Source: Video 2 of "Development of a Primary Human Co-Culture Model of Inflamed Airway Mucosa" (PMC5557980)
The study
The authors grow airway epithelium from primary human airway basal cells (one donor without lung disease) at air-liquid interface on the underside of a transwell filter with 3 µm pores, add human blood neutrophils, and study how neutrophils behave at this barrier.

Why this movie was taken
It is the test with an imposed chemoattractant and no bacteria. Neutrophils (about 1 million) are placed in the upper, basolateral chamber; fMLP (100 nM) is in the lower, apical one. Imaging is two-dimensional cross-sectional micro-optical coherence tomography (µOCT), from below. There is no stain or label: grey level is reflected light, so cell types have no separate colours. Single panel. The transwell sits roughly 100 µm above the holder's transparent bottom. The printed clock, read as h:min:s, runs from 00:00:00 to 02:02:08. Resolution is about 2 µm lateral and 1 µm axial; no scale bar is visible in the two frames checked. Structures are not labelled in those frames, and the frame interval is not stated for this movie.

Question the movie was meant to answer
Where are the neutrophils relative to the epithelium over about two hours with fMLP on the apical side, and how are they arranged?

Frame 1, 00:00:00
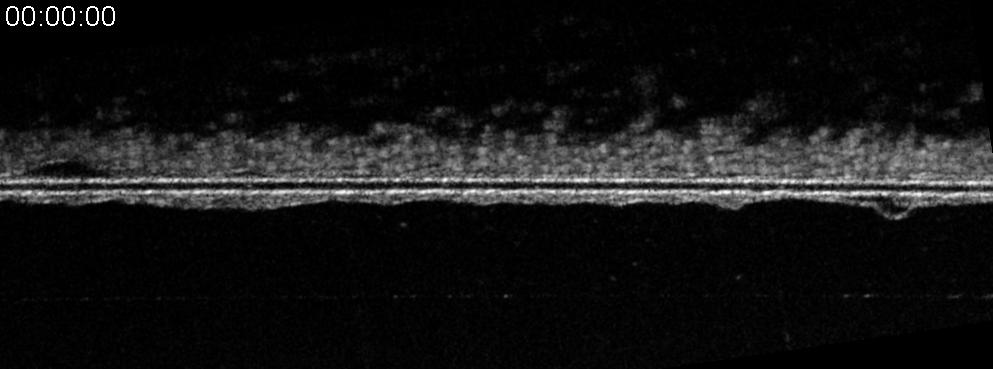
This is an airway wall built upside down: human basal cells have differentiated into an epithelium on the underside of a porous filter, so its apical, air-facing side points down and its basolateral side faces the filter. In inflamed airways, neutrophils leave the blood, cross the matrix and squeeze between epithelial cells into the lumen. Here they must first pass the 3 µm pores, then the epithelial junctions. fMLP, a formylated peptide mimicking bacterial products, binds the neutrophil receptor FPR1; diffusing up from the apical chamber, it should polarise the cells and direct them downward. The test is whether that gradient alone, without bacteria, draws them across, and how they then arrange themselves.

At time zero the neutrophils are almost all still basolateral. They have probably settled by gravity into a granular bed several cells deep on the filter, whose two faces give the paired bright lines, with stragglers above. Beneath it the epithelium forms a thin, continuous, gently uneven sheet with a few local bulges. The apical fluid down to the holder bottom is nearly empty; its few specks could be debris, shed cells or early neutrophils, which scattering alone cannot distinguish. No substantial transmigration is evident yet.

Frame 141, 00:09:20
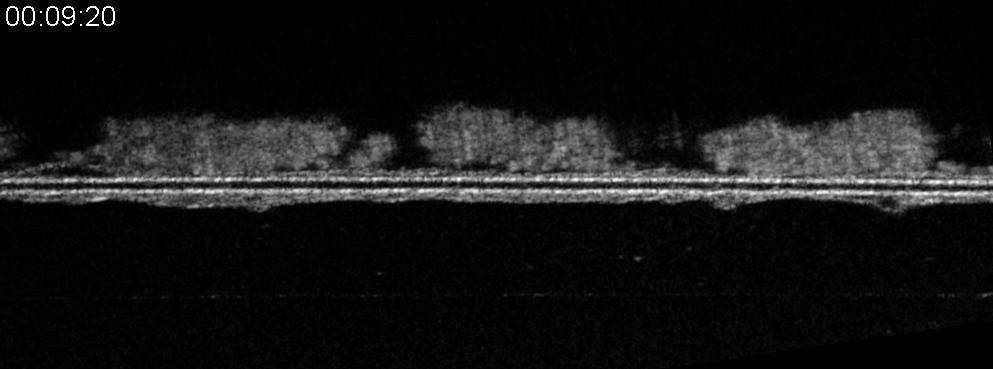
Within ten minutes the neutrophils have turned from a settled bed into tight multicellular clusters, still on the basolateral side. The suspended stragglers are largely gone from view by about three minutes, probably having sunk into the bed. Fissures open from about one and a half minutes, become clear gaps by five and then widen. The bed ends as three large, steep-sided masses as tall as before or slightly taller, so cells have drawn together sideways, though some may have left this imaging plane.

This speed fits active crawling and neutrophil-to-neutrophil adhesion. In other work, fMLP activates the β2 integrin Mac-1 and prompts LTB4 release, which recruits neighbours; either could act here if fMLP has leaked across, but unprompted clumping remains possible. A thin layer stays on the filter between clusters, probably adherent neutrophils.

The epithelium remains continuous, and the apical fluid holds only scattered, changing specks, so substantial transmigration has not begun.

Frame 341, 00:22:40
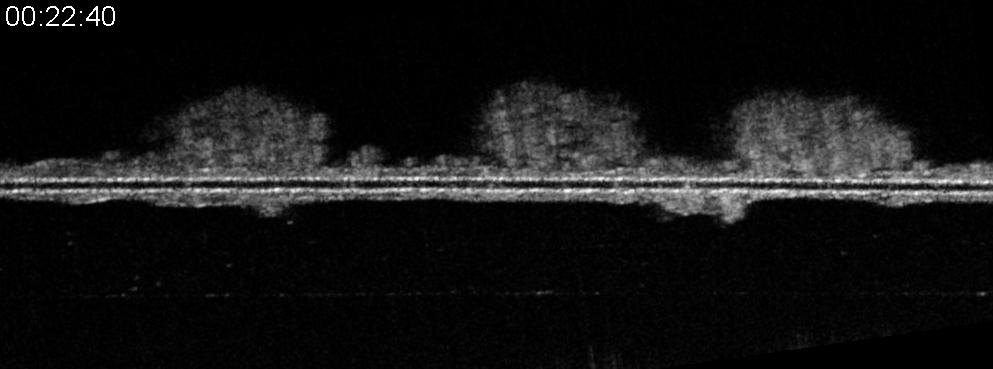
The neutrophils are now doing two things at once: the clusters keep compacting, and the first group seems to be crossing. Each cluster narrows and rises into a dome, and the two lobes of one merge by about 20 minutes, as if adhesion between neutrophils outweighs spreading on the filter. The loose clump between the middle and right clusters vanishes by about 14 minutes, having joined a cluster, settled or left the plane; a small one beside the left cluster persists.

Meanwhile the layer on the filter between the middle and right clusters thickens from about 16 minutes. At the same time, narrow bright spots appear across the filter's dark core beneath it, as expected if cells fill individual pores. The epithelial side directly below swells only afterwards, from about 18 minutes, and by 22:40 bears a ragged mass projecting into the apical fluid. Pore filling followed by an apical bulge at the same place is probably local transmigration, perhaps at a weak junction beside an existing bulge; epithelial swelling or mucus could look similar. Elsewhere the sheet changes little, and few particles float free apically.

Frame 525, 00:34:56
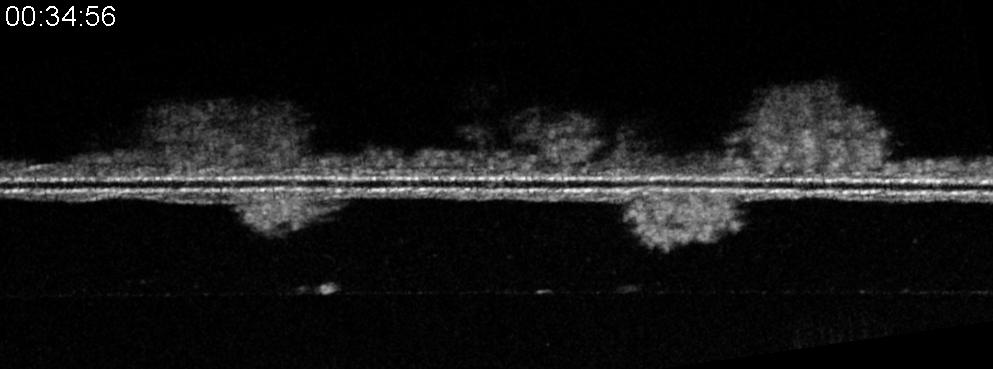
Transmigration is now convincing, and it is focal: neutrophils appear to accumulate at two sites on the apical side while most of the epithelium stays thin. The first mass rounds up and deepens steadily, reaching about halfway to the holder floor and roughly tripling its area in this plane. The second, growing slowly from an existing bulge until about 29 minutes, then doubles by the end. Both are granular like the basolateral clusters, which makes swelling or mucus less likely. Another early bulge, below the right cluster, flattens instead, so a bulge alone does not make an exit.

Above, adhesion no longer dominates. The middle cluster, beside the larger exit site, sheds a lobe around 29 minutes and shrinks to a remnant; the left one lowers late, the right one narrows. Meanwhile the filter layer between the left and middle clusters thickens, so neutrophils probably crawl sideways to permissive sites, although some may leave the plane.

A first bright body lies on the floor by about 28 minutes, with more in the fluid and on the floor from about 31, probably released neutrophils or small clumps. Most cells stay attached, by a means this movie cannot show. Mac-1 is a doubtful answer: across intestinal T84 cells, blocking its CD18 chain left more neutrophils attached (PMC5377939).

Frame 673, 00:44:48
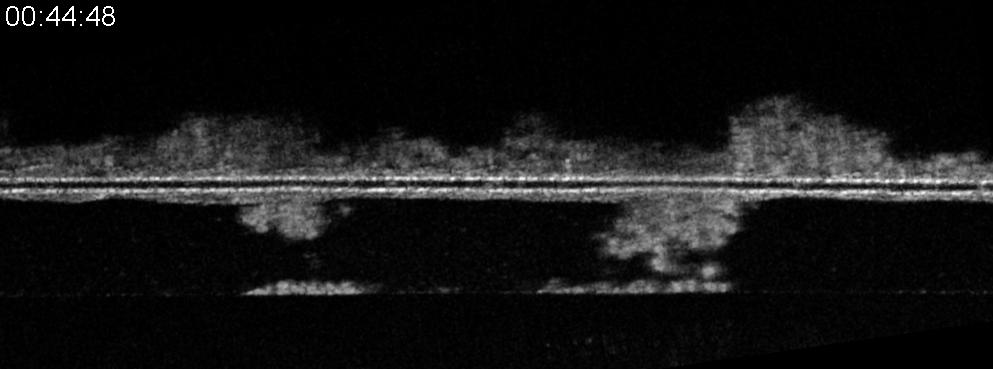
Transmigration has moved from accumulation to release: neutrophils are now leaving the two apical masses and settling on the holder floor. Floor deposits grow from a few bodies into two low layers, one beneath each mass, which supports local shedding. A body is caught between the left mass and the floor at 40 minutes, and by 43 minutes a clump separates from the larger mass, whose lower edge then frays into strands nearly reaching the floor. A sinking cell should cross this gap in well under a minute, so few are caught falling.

Arrival still exceeds loss: the larger mass grows by about 60% in this plane and the left one by about a fifth. Basolaterally, the left cluster lowers and the right one begins to sink, while small mounds re-form between them. Weight and weakening adhesion may both drive release; in intestinal T84 cultures, neutrophils with blocked CD18 detached less (PMC5377939), so detachment may need integrin-based motility.

Released cells are alive and crawling. Separate floor bodies move steadily away from the deposits at up to about one body length per minute, some in opposite directions at the same time, which drift of the fluid cannot explain.

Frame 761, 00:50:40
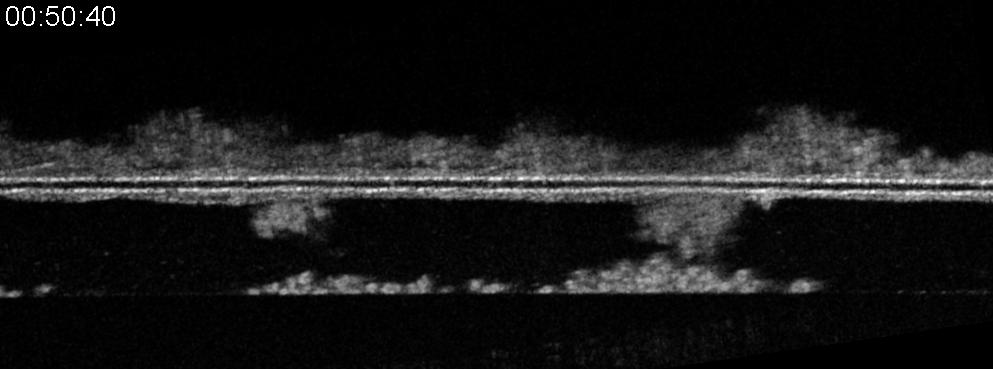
Release now outpaces arrival: the neutrophils are transferring from the epithelium to the holder floor, partly in sudden group drops. At 45:36 a strand from the larger mass reaches the floor layer, and within about 15 seconds that layer has risen from about one cell deep to a mound several cells high. The mass then narrows in pulses, its lower edge fraying, re-forming and touching the mound again around 48 and 50 minutes. The left mass sheds bodies around 46 minutes, is largest at 47, then loses about a third of its area, so the balance is tipping, at least in this plane.

Floor neutrophils also spread sideways, and single bodies appear far from either mass by 48 to 49 minutes. Some crawl in from the edge of the view, so they need not have come from these two sites; others cross the bare floor in either direction. This fits fMLP around them being nearly uniform, stimulating movement without a strong direction.

Basolaterally, the right cluster loses its steep side and slumps, so cells remain available to feed the nearby exit. A small nub beside the larger mass, visible from about 47 minutes, may be a new exit point. Elsewhere the epithelium stays thin and continuous.

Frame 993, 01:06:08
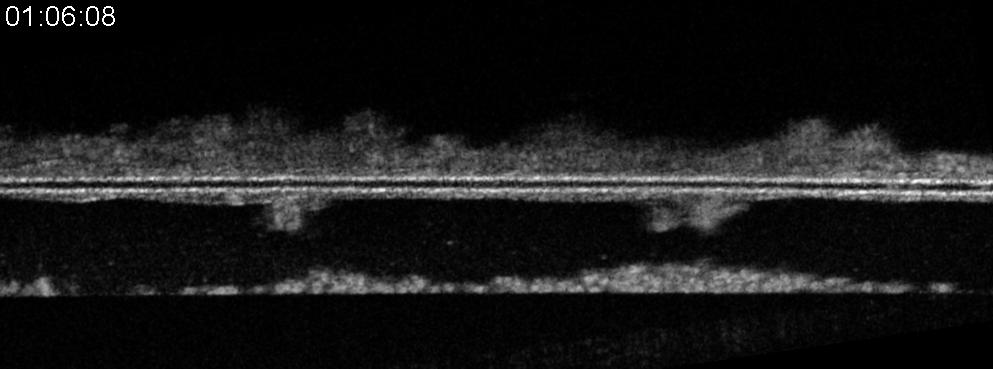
The apical masses are draining: neutrophils still reach the same two exit sites, but attached cells are being lost faster than they are replaced. The larger mass touches the floor mound repeatedly, and by 54 to 55 minutes it is drawn out into a neck joining epithelium to mound. The neck parts before 56 minutes, leaving two short lobes above a clear gap and a mass half its former area, so a large adherent group came away within about a minute. The lobes fray and partly re-form, suggesting continued supply, then shrink to stubs; the left mass regrows and narrows later.

Floor neutrophils then spread: the mound flattens late, the two deposits nearly join, and the cells come to cover most of the floor in this plane, fitting crawling plus settling.

Basolateral cells are not exhausted. Their clusters loosen into a broader, uneven layer, including above the larger exit. Supply through the sites may instead be limiting, perhaps from a fading gradient, FPR1 desensitisation or partial resealing; this plane cannot decide.

The nub beside the larger mass disappears by about 58 minutes, so it did not become a lasting exit. The rest of the epithelium remains continuous.

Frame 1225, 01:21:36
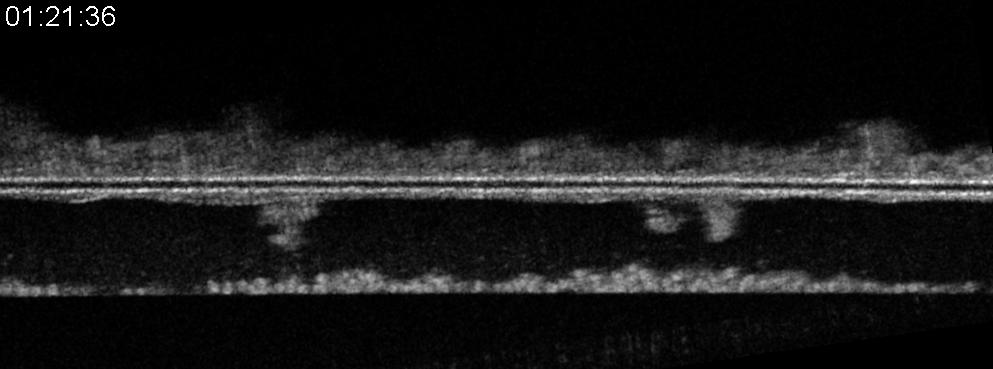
The two exit sites have settled into repeated filling and shedding: the larger one holds a nearly constant size, while the left one swings up and down. The left mass loses cells first: at about 68 to 69 minutes a clump sits on the floor beneath it with a body between them, and further pieces hang just below it at 71 and 74 minutes. Yet it is whole again by about 76 minutes and now about half as long again as at the start, so arrivals are replacing losses. At about 70 minutes two bodies also hang beneath the larger site. Neutrophils probably leave in adherent groups, once the lowest cells hold each other better than they hold those above.

The larger site persists as two separate lobes, perhaps neighbouring openings; one lengthens late. Their fixed position favours lasting weak points in the epithelium, which elsewhere stays thin and continuous.

Floor neutrophils cover nearly all of the floor in this plane by about 73 minutes, and the larger mound flattens from about 76. The fluid above them now holds many faint specks much smaller than a cell, several times more than at 50 minutes. They could be vesicles, mucus or cell fragments shed by activated neutrophils.

Basolateral cells level into a more even layer, still thick, so available cells are not limiting; passage through the few exits may be.

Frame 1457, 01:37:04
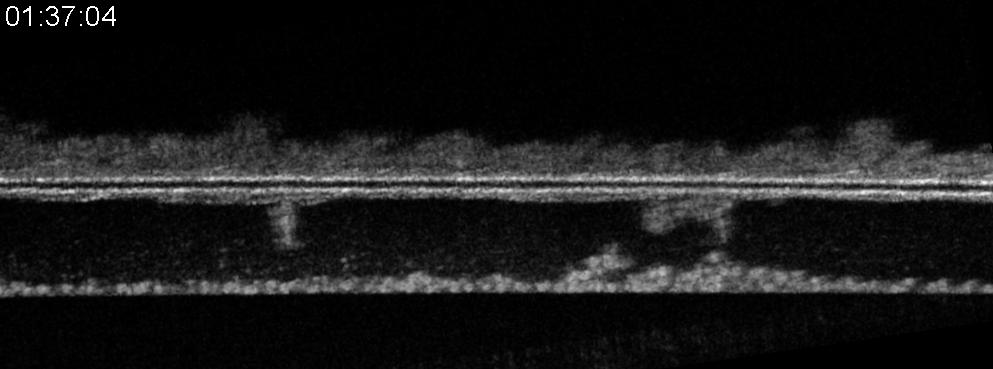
The exit sites keep filling and shedding, while released neutrophils now carpet the whole holder floor in this plane. The left mass has a body just below it at 1:24, hooks sideways at 1:32 and frays at 1:34. It ends as a slender column of similar length but about a third less area, so arrivals no longer fully replace losses there, perhaps through a smaller opening. The last gaps in the floor layer far from the exits fill to about one cell deep, consistent with outward crawling.

At the larger site the two lobes stay in place, linked only briefly, for example around 1:31, until about 1:35; then a more lasting band of cells joins them beneath the epithelium. By 1:37 one lobe has thinned into a strand. Below, a peak on the mound at 1:32 subsides by 1:34; between 1:36:32 and 1:36:48 a steep clump rises, overhanging by 1:37. An overhang needs cells holding one another, so this is probably a freshly landed adherent group, although neutrophils re-clustering on the floor could look similar.

The small specks in the apical fluid keep multiplying. The basolateral layer remains thick and the intervening epithelium thin and continuous, further evidence that exits, not available cells, limit passage.

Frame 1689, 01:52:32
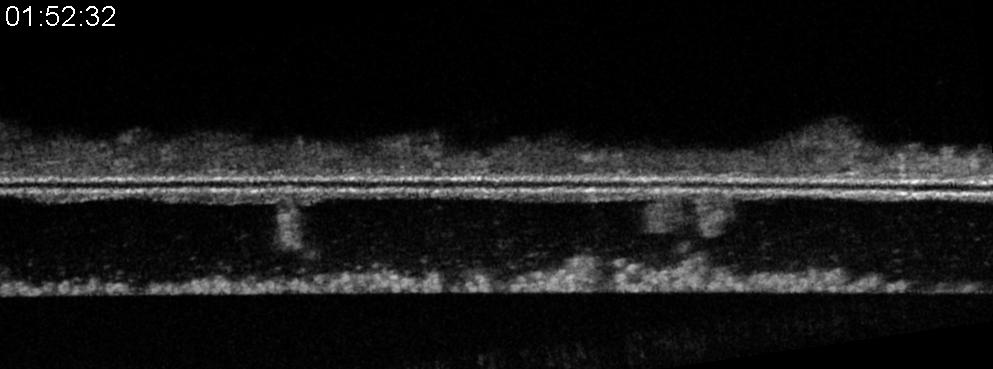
The system is in a sustained shedding regime: neutrophils keep emerging at the same two sites, and attached groups are lost and replaced with little net change. At the larger site, a rounded body hangs free below the lobes at 1:37:52, another is partway to the floor at 1:44, and a small one is below again at 1:52. The band joining the lobes loosens for a moment near 1:38, lasts until about 1:46, opens at 1:47 to 1:48, returns at 1:49 and weakens again by 1:52. It is probably a bridge of adherent cells that breaks and re-forms rather than two openings merging. The left column slants and lengthens, shortens by 1:47, then recovers with a fragment beneath it.

On the floor, the overhanging clump subsides within about half a minute, which favours a loosely bound, freshly landed group over stable re-clustering. The mound stays low until about 1:50, then new peaks and clefts appear by 1:52. These could reflect fresh arrivals or local regrouping. The far edge of the carpet thins, so its coverage is still shifting.

The apical fluid now holds about ten times as many bright, sub-cellular specks as at half an hour, so material besides whole cells is accumulating there. The basolateral layer remains thick but dips above the larger exit, perhaps from local drainage. The epithelium elsewhere is unchanged.

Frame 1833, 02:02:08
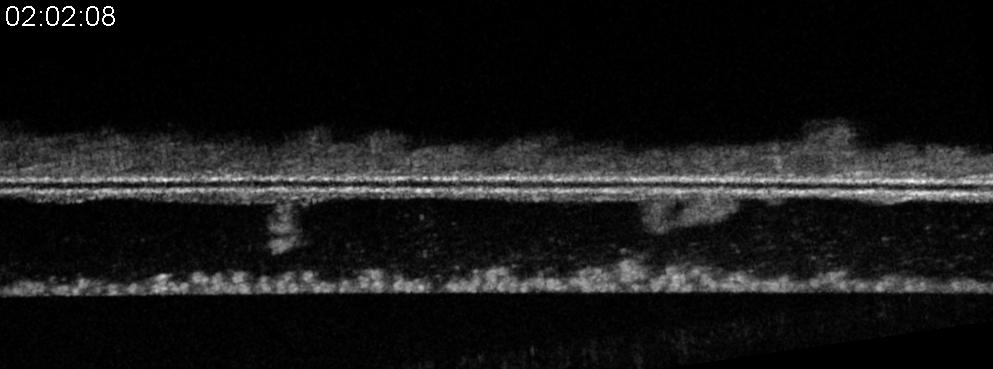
The system ends still in slow, focal transmigration, with neutrophils in three places: a thick basolateral reserve, two groups hanging from the epithelium, and a floor carpet. A body lies just above the floor under the larger site at 1:53; its lobes then draw together by 1:54 and join below a small dark gap by 1:56. This arch lasts to the end, so adhesion between neutrophils can hold such a bridge for at least six minutes, probably with fluid trapped inside.

The left column narrows at 1:57, swells into a bulb on a thin neck by 1:59, then pinches near its tip by 2:02. This suggests continued supply and another group about to detach.

The floor mound flattens by 1:54, then regains peaks although the arch sheds nothing obvious, favouring regrouping or unseen arrivals. The carpet's thin far edge refills, and small specks still fill the fluid above it.

The epithelium between exits stays thin and continuous. Crossing without bacteria fits an fMLP-driven response. In the same kind of assay across intestinal T84 cells, omitting fMLP gave negligible migration (PMC5377939), but this airway model needs its own control without it.

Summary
Neutrophils must pass the filter pores and then the epithelial junctions to reach apical fMLP, which is known to activate and guide them through FPR1. At 0:00 they form a basolateral bed above a thin, continuous epithelium. By 9 minutes they have gathered into clusters, probably by crawling and mutual adhesion. From about 16 minutes narrow bright spots cross the filter core at one place, probably cells in pores; from about 18 minutes granular material appears beneath the epithelium there, and by 34:56 two large apical masses make local transmigration convincing. Meanwhile, some basolateral clusters shrink as the layer between them thickens. Bodies reach the holder floor from about 28 minutes and crawl there. The masses keep growing while they shed, and are largest at about 45 to 47 minutes. They then lose cells in group drops, clearest at 45:36 and when a neck to the floor parts just before 56 minutes, and afterwards hold a smaller, roughly steady size while filling and shedding. Cells cover nearly the whole floor in this plane from about 1:13, and all of it by 1:37:04, consistent with settling and crawling. At 2:02:08 a thick basolateral layer, two attached apical groups and the carpet coexist. The basolateral layer keeps roughly three-quarters of its 9-minute area in this plane, so passage through a few exits, rather than cell number, probably limits transfer.

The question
Neutrophils start basolateral, and by two hours occupy both sides of the epithelium: a basolateral layer, two groups attached apically, and a carpet on the floor. The frames at 0:00, 34:56, 50:40 and 2:02:08 show this sequence; 1:37:04 shows the carpet and the narrowed attachments. The arrangement is clustered and focal, with most of the intervening epithelium thin and free of attached masses. The movie answers position and arrangement clearly for this plane, but only partly overall. The study's three-dimensional fMLP movie shows many such hanging clusters spread over the sheet, so two per plane is a sample of a wider pattern. Cell identity rests on scattering and context, individual crossings are not resolved, and one plane cannot give total numbers. Without a no-fMLP control, it does not prove that fMLP drove the crossing, although across intestinal T84 cells migration without fMLP was negligible (PMC5377939).

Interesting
1. Both exit sites stay in nearly the same place for over 90 minutes, and both begin at or beside a bulge already present at time zero, while another bulge flattens unused. They may be weak junctions, or openings that early neutrophils created and followers reused. Neutrophils crossing T84 cells also seemed to follow each other through distinct breaches (PMC5377939). Confidence is high in their persistence, low in the cause. Volumetric µOCT with labelled junctions, before and during crossing, could separate these.

2. Basolateral cells cluster within 10 minutes, then later level into a layer. This resembles swarming followed by dispersal. In the study's movie with infected epithelium, where the bacteria could supply their own attractants, similar clusters form by about 10 minutes. Confidence in the rearrangement is high, in swarming moderate to low. Test it without fMLP or bacteria, with blocked LTB4 receptors, and on bare filters.

3. Apical cells form columns and a dark-centred arch lasting from about 1:56, and appear to detach in groups. Neutrophil adhesion, mucus or extracellular DNA could hold them. Mac-1 is a doubtful glue, since T84 experiments with blocked CD18 gave more durable clusters (PMC5377939). Confidence is moderate in cohesion, low in mechanism. Faster volumetric imaging with neutrophil, mucus and DNA labels, plus DNase, could distinguish these.

4. Specks much smaller than a cell accumulate in the apical fluid from about an hour. Confidence is high that they increase, low in what they are: vesicles, mucus, or neutrophil or epithelial fragments. Sampling the fluid over time would tell.

